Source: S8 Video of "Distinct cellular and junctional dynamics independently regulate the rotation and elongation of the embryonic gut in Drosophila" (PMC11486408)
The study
The embryonic hindgut, a tube with a single-layered epithelium, undergoes left-right asymmetric rotation and elongation during the same period. The authors combine mutants, live imaging, cultured guts and computer models to ask how cell behaviours in the epithelium are controlled and whether they depend on each other.

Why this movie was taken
It tests the gene Par-3 (bazooka). The embryo is homozygous for baz4, a presumptive null allele. RedStinger, a nuclear marker driven in the hindgut epithelium, is shown in grey/white. Green, yellow and blue circles mark nuclei of three central columns, defined at 0 min and followed over time. Single panel, live confocal imaging from the dorsal side, anterior at top, starting around late stage 12. The z depth was adjusted at each time point to follow the nuclei. Printed clock 0 to 60 min, 13 frames, one every 5 min. No scale bar in the frames shown.

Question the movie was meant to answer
In the Par-3 mutant hindgut, do nuclei change position relative to their neighbours within and between the marked columns over one hour, and if so, in which direction and how much?

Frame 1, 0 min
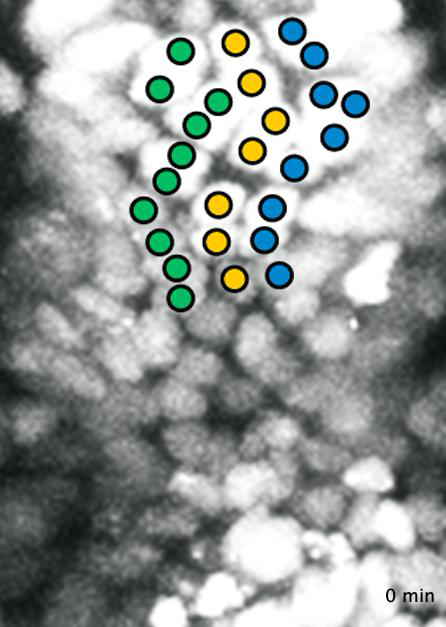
The hindgut here is a tube one epithelial cell thick, seen from the dorsal side just as it is due to twist and lengthen. In wild-type embryos it rotates 90° counterclockwise as viewed from the posterior. Cells with left-right skewed shapes drive this by sliding: each shifts leftward past its posterior neighbour without needing junction remodelling, so a column of sliding cells comes to lean left at its anterior end (PMC5997448). Lengthening is attributed to cell intercalation with no left-right bias (PMC5997448).

Par-3 helps position adherens junctions, and in the germband it is planar polarised opposite to myosin II and supports intercalation (PMC9290619). Removing it asks whether rearrangement, sliding or both depend on it. Zygotic baz mutants carry maternal product (PMC2848566), so the loss may be incomplete.

RedStinger reports nuclei, so junctions and cell outlines must be inferred. At the start, ten, seven and nine nuclei are marked in the left, middle and right columns. The columns are distinct but irregular, with some nuclei side by side, and they draw closer together posteriorly. They run nearly along the body axis, leaning slightly right at the anterior end, by about 4° on the left to 12° on the right. That lean is the baseline for sliding; the neighbour order is the baseline for rearrangement.

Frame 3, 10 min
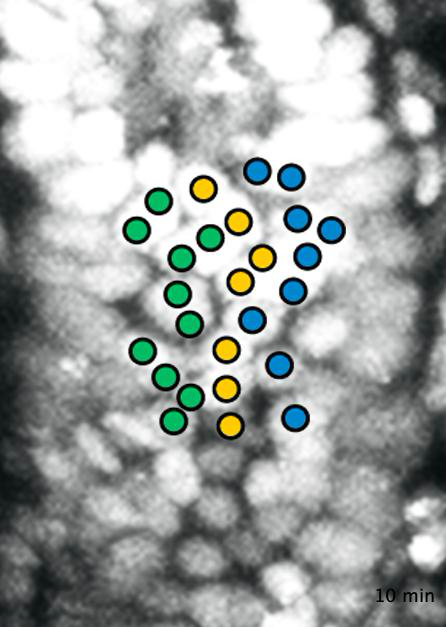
The whole marked sheet travels toward the posterior at a fairly steady pace. At late stage 12 this probably reflects germband retraction carrying the hindgut along, although embryo drift could contribute; shared transport says nothing about rearrangement.

Against that common motion, some neighbours do shift without Par-3. The seventh right-column nucleus moves toward the midline and ends beside the widened gap between the fourth and fifth middle nuclei, while the sixth left-column nucleus approaches the same gap from the other side and leaves its posterior neighbour behind. These moves suggest early local intercalation, but without membranes a junction exchange cannot be confirmed.

The anterior nuclei also swing left while the posterior ones hold their place, so the columns lose their slight rightward lean and now run straight along the body axis. That is the direction in which wild-type cells slide past their posterior neighbours. However, the line across the three columns turns almost as far (about 6°, against 8° along the columns), leaving the right column lagging anteriorly. Rotation of the whole patch therefore explains most of the swing, and sliding is only possible so far.

The tissue has not yet elongated: middle and right columns keep their length, the left shortens by about a tenth, and the posterior end spreads slightly.

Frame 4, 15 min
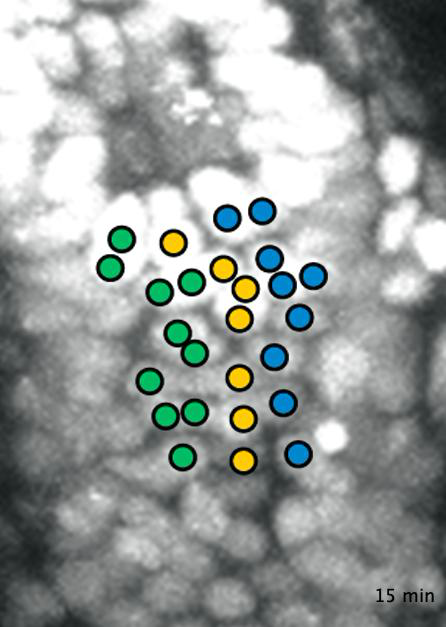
The Par-3 mutant epithelium now slides leftward in the wild-type sense. Anterior nuclei swing left while posterior ones stay in line or drift slightly right, so in five minutes all three columns go from straight to leaning left by about 10°. The line across the columns does not turn, so rotation of the whole patch cannot explain the lean: nuclei are displaced leftward relative to the neighbours posterior to them. Cell sliding, driven within the epithelium, is the likely cause, though curving or passive shear by surrounding tissue could contribute. Transport toward the posterior slows to roughly half its earlier pace and is nearly equal in the three columns, so the right column keeps its earlier lag.

One suggested intercalation does not hold: the seventh right-column nucleus withdraws from the midline, and the gap between the fourth and fifth middle nuclei partly closes. Such reversals could reflect unstable contacts, or simply nuclei moving within cells that keep their neighbours.

Local shifts persist. The ninth left-column nucleus lags until it sits beside the eighth, and the fifth right-column nucleus comes nearly level with the fourth. Both place nuclei side by side rather than lining them up along the tube, and no column lengthens appreciably.

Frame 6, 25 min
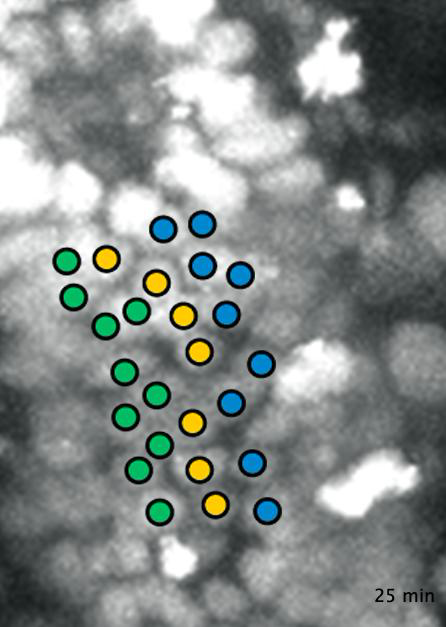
The Par-3 mutant epithelium begins to lengthen here: its posterior end advances about three times as far as its anterior end, stretching all three columns by roughly 13–19% along the body axis. The anterior part narrows modestly while the middle does not, so convergence is only local. Stretching by germband retraction, or curved tissue turning into view, could contribute.

Some rearrangement accompanies this. The two right-column nuclei that had come level separate along the tube. The ninth left-column nucleus, previously beside the eighth, enters the middle column between its fifth and sixth nuclei at 20 min, already anterior to the eighth, then withdraws but stays anterior to it. The entry between columns fails, but the order within the column probably reverses, unless the nuclei merely shifted within their cells.

The whole patch now moves left, with its anterior end still leading. Shared leftward travel could be drift, but the columns' leftward lean deepens from about 11° to 16° while the line across them hardly turns. Most nuclei are again displaced left relative to their posterior neighbours, so leftward sliding probably continues while the tube elongates.

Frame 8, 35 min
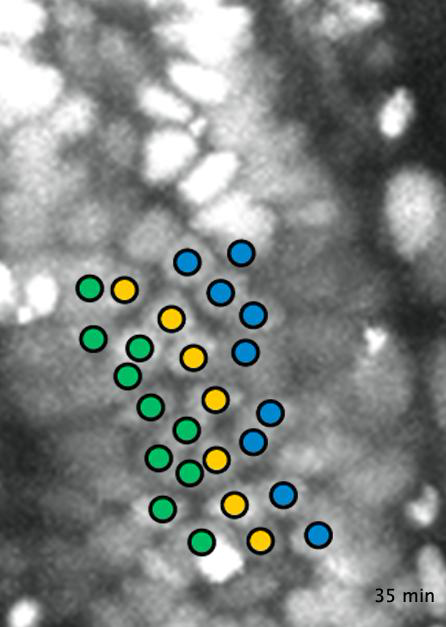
The Par-3 mutant epithelium stops lengthening overall and redistributes its cells instead. All three columns keep nearly the same length along the body axis, but the anterior half stretches while the posterior half shortens, because nuclei near mid-length advance farthest. The leftward drift reverses to the right, mostly in the first five minutes, and the posterior end swings farthest. The anterior nuclei thus end still farther left of the nuclei posterior to them: the columns' lean grows from about 16° to 20°, with no turn of the line across them. Leftward sliding probably continues at a slower pace, although bending or pulling by surrounding tissue would move the posterior end in the same way.

Some rearrangement continues. The third and fourth left-column nuclei, earlier nearly side by side, now line up along the tube, as convergent extension would require. The ninth left-column nucleus stays anterior to the eighth, supporting their order reversal, and again closes on the fifth middle nucleus, while the seventh comes closer to level with it. The sixth and seventh right-column nuclei also draw together, so local moves partly cancel.

The columns advance posteriorly by almost equal amounts on average, so the patch as a whole does not rotate.

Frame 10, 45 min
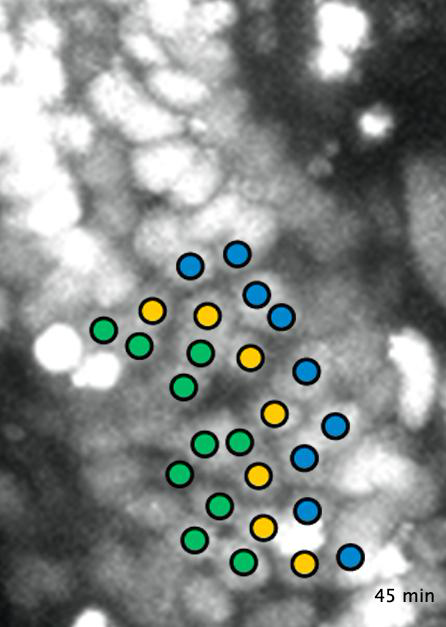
The Par-3 mutant epithelium bends again rather than elongating. In the first five minutes the whole sheet moves right and posteriorly. Its anterior nuclei then move back anteriorly while the posterior end edges onward, and the middle bulges right. The right column, on the outside of this curve, lengthens by about 8%; the left, on the inside, shortens by about 9%, and the middle one barely changes. That pattern fits bending of the gut, probably partly imposed by surrounding tissue.

Nuclei keep shifting locally, but often side by side. The second left-column nucleus comes almost level with the first, the sixth draws level with the fifth, and the first two middle nuclei become level. The sheet widens slightly around mid-length, opposite to convergent extension. The ninth left-column nucleus backs away from the fifth middle one yet stays anterior to the eighth, so only their reversal persists.

Leftward sliding makes no clear further progress. The columns' lean deepens to about 25° at 40 min and then relaxes to about 20°, while the line across them turns by a similar amount as the left column moves farther posteriorly than the right. This fits whole-patch rotation and bending better than sliding, but the lean already gained is kept.

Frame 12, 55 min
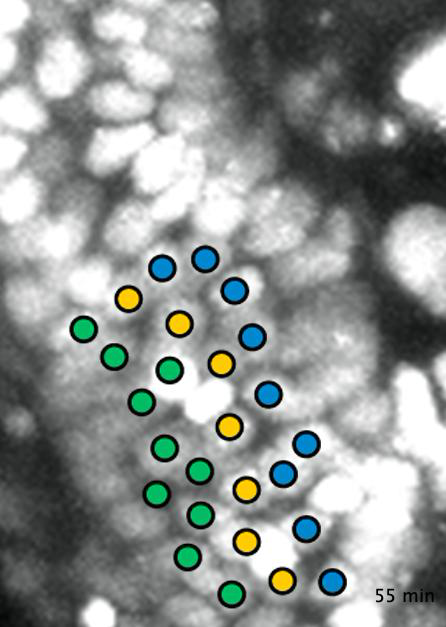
The Par-3 mutant epithelium lengthens again, largely by straightening its earlier curve. In the first five minutes the posterior end moves onward while the anterior end barely shifts. The whole sheet then swings left and posteriorly, with the mid-length nuclei of the middle and right columns swinging farthest and undoing the rightward bulge. The left column, previously on the inside of the bend, gains about 14% in length, the middle about 11% and the right 6–7%. That gradient is what unbending predicts, but since even the outer column lengthens, there is probably some added stretch or rearrangement.

Several side-by-side pairs now separate along the tube: the first two nuclei in the left and middle columns, and the fifth and sixth on the left. The ninth left-column nucleus remains anterior to the eighth. No marked nucleus clearly enters another column, and narrowing is slight and absent at mid-length, so convergence is weak.

Leftward sliding has stalled: on average nuclei hold their left-right position relative to their posterior neighbours, and the columns keep leaning left by a little over 20°. Elongation therefore proceeds here without further sliding.

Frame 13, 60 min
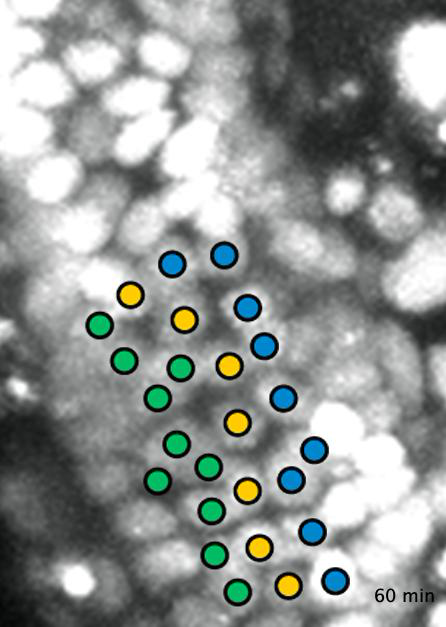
The Par-3 mutant epithelium stops lengthening and shifts right nearly as a unit. The left and right columns keep their length, and the middle one gains only about 3%. Right-column nuclei move slightly posteriorly on average, left-column nuclei slightly anteriorly, and middle ones hardly at all, as a slight rotation of the sheet would produce. Nuclei show no net left-right shift against their posterior neighbours, and the leftward lean stays at about 22°.

Local rearrangement is clearest posteriorly: the eighth left-column nucleus moves sharply toward the midline and lines up behind the ninth, consolidating their reversed order. The seventh lags outside this file. In the right column, the third nucleus leaves the second and closes on the fourth.

After an hour, the columns have turned from a slight rightward to a clear leftward lean, most of it gained by 25 min, and have kept it. Most nuclei, 17 of 23, now lie farther left relative to the next nucleus posterior in their column, by about half a nuclear spacing on average. Directional leftward sliding therefore occurs without zygotic Par-3, as does lengthening, although maternal Par-3 could support both. Exchange between columns is limited.

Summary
The embryonic hindgut is a one-cell-thick epithelial tube that lengthens and twists over the same period. In wild type, cells slide leftward past their posterior neighbours to twist it, and intercalation without left-right bias lengthens it (PMC5997448). Par-3 helps position adherens junctions, so its loss could disturb either.

In this baz4 embryo the marked dorsal epithelium is carried posteriorly, fastest over 0–15 min, probably with germband retraction. Meanwhile the columns turn from leaning about 8° right at their anterior end to about 16° left by 25 min, and end near 22°. From 10 to 35 min the line across the columns hardly turns, so this is shear: leftward sliding, quickest at 10–15 min and stalled after 45 min.

Length along the body axis is gained mainly at 15–25 and 45–55 min, with bending between. Over the hour the left, middle and right columns gain roughly 8%, 23% and 30–34%. The patch as a whole stretches by about 40% along the tilted tissue and narrows by about a fifth. In the wild-type companion the figures are about 33% and 15%, so elongation is not visibly blocked.

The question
Yes: nuclei change position relative to their neighbours, and the shift along the columns is directional. Over 60 min, 17 of 23 nuclei move left relative to the next nucleus posterior in their column, by a mean of about 0.45 nuclear spacing (roughly 0.34 by 30 min). The same measure gives about 0.26 spacing leftward in the wild-type companion and no significant shift in the E-cadherin mutant. Whole-patch rotation of about 10° explains part of the mutant's 28° turn, not all of it.

Within columns, the eighth and ninth left-column nuclei probably reverse order by 20 min and stay reversed. Between columns, the ninth left-column nucleus enters the middle column at 20 min and withdraws; no marked nucleus is lastingly inserted. The left column ends less than one spacing farther posterior relative to the right, which rotation can explain.

Par-3 is therefore not strictly needed zygotically for leftward sliding or elongation, but maternal product may remain (PMC2848566). Nuclei cannot prove junction exchange, identities between frames are inferred, and this is one embryo per genotype. Turning of the whole hook-shaped gut can also mimic a leftward shift.

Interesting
1. Sliding and lengthening differ in time and in genotype. Here sliding is mostly early, while lengthening resumes at 45–55 min without it; the E-cadherin companion lengthens by about a quarter with almost no sliding. This suggests separable processes. I hold it moderately, with single embryos. Measuring both in several embryos per genotype, with membranes marked, would test it.

2. Nuclei jostle more without Par-3. Movement not shared with the patch averages about 0.20 spacing per 5 min, against 0.14 in the wild-type companion and 0.20 in the E-cadherin mutant. Contacts may be less stable, or nuclei may move more within fixed cells or be marked less precisely. I hold this weakly. Imaging E-cadherin and myosin II in mutant and control embryos, including ones with maternal Par-3 reduced, would separate these.

3. The middle column lengthens by spreading its nuclei: mean spacing grows by about a third (about a quarter in the wild-type companion), with no marked nucleus inserted. Cells may be stretching, or unmarked cells may be entering. I am confident of the spacing, not the cause. Membrane imaging with cell-shape and neighbour-exchange measurements would decide.

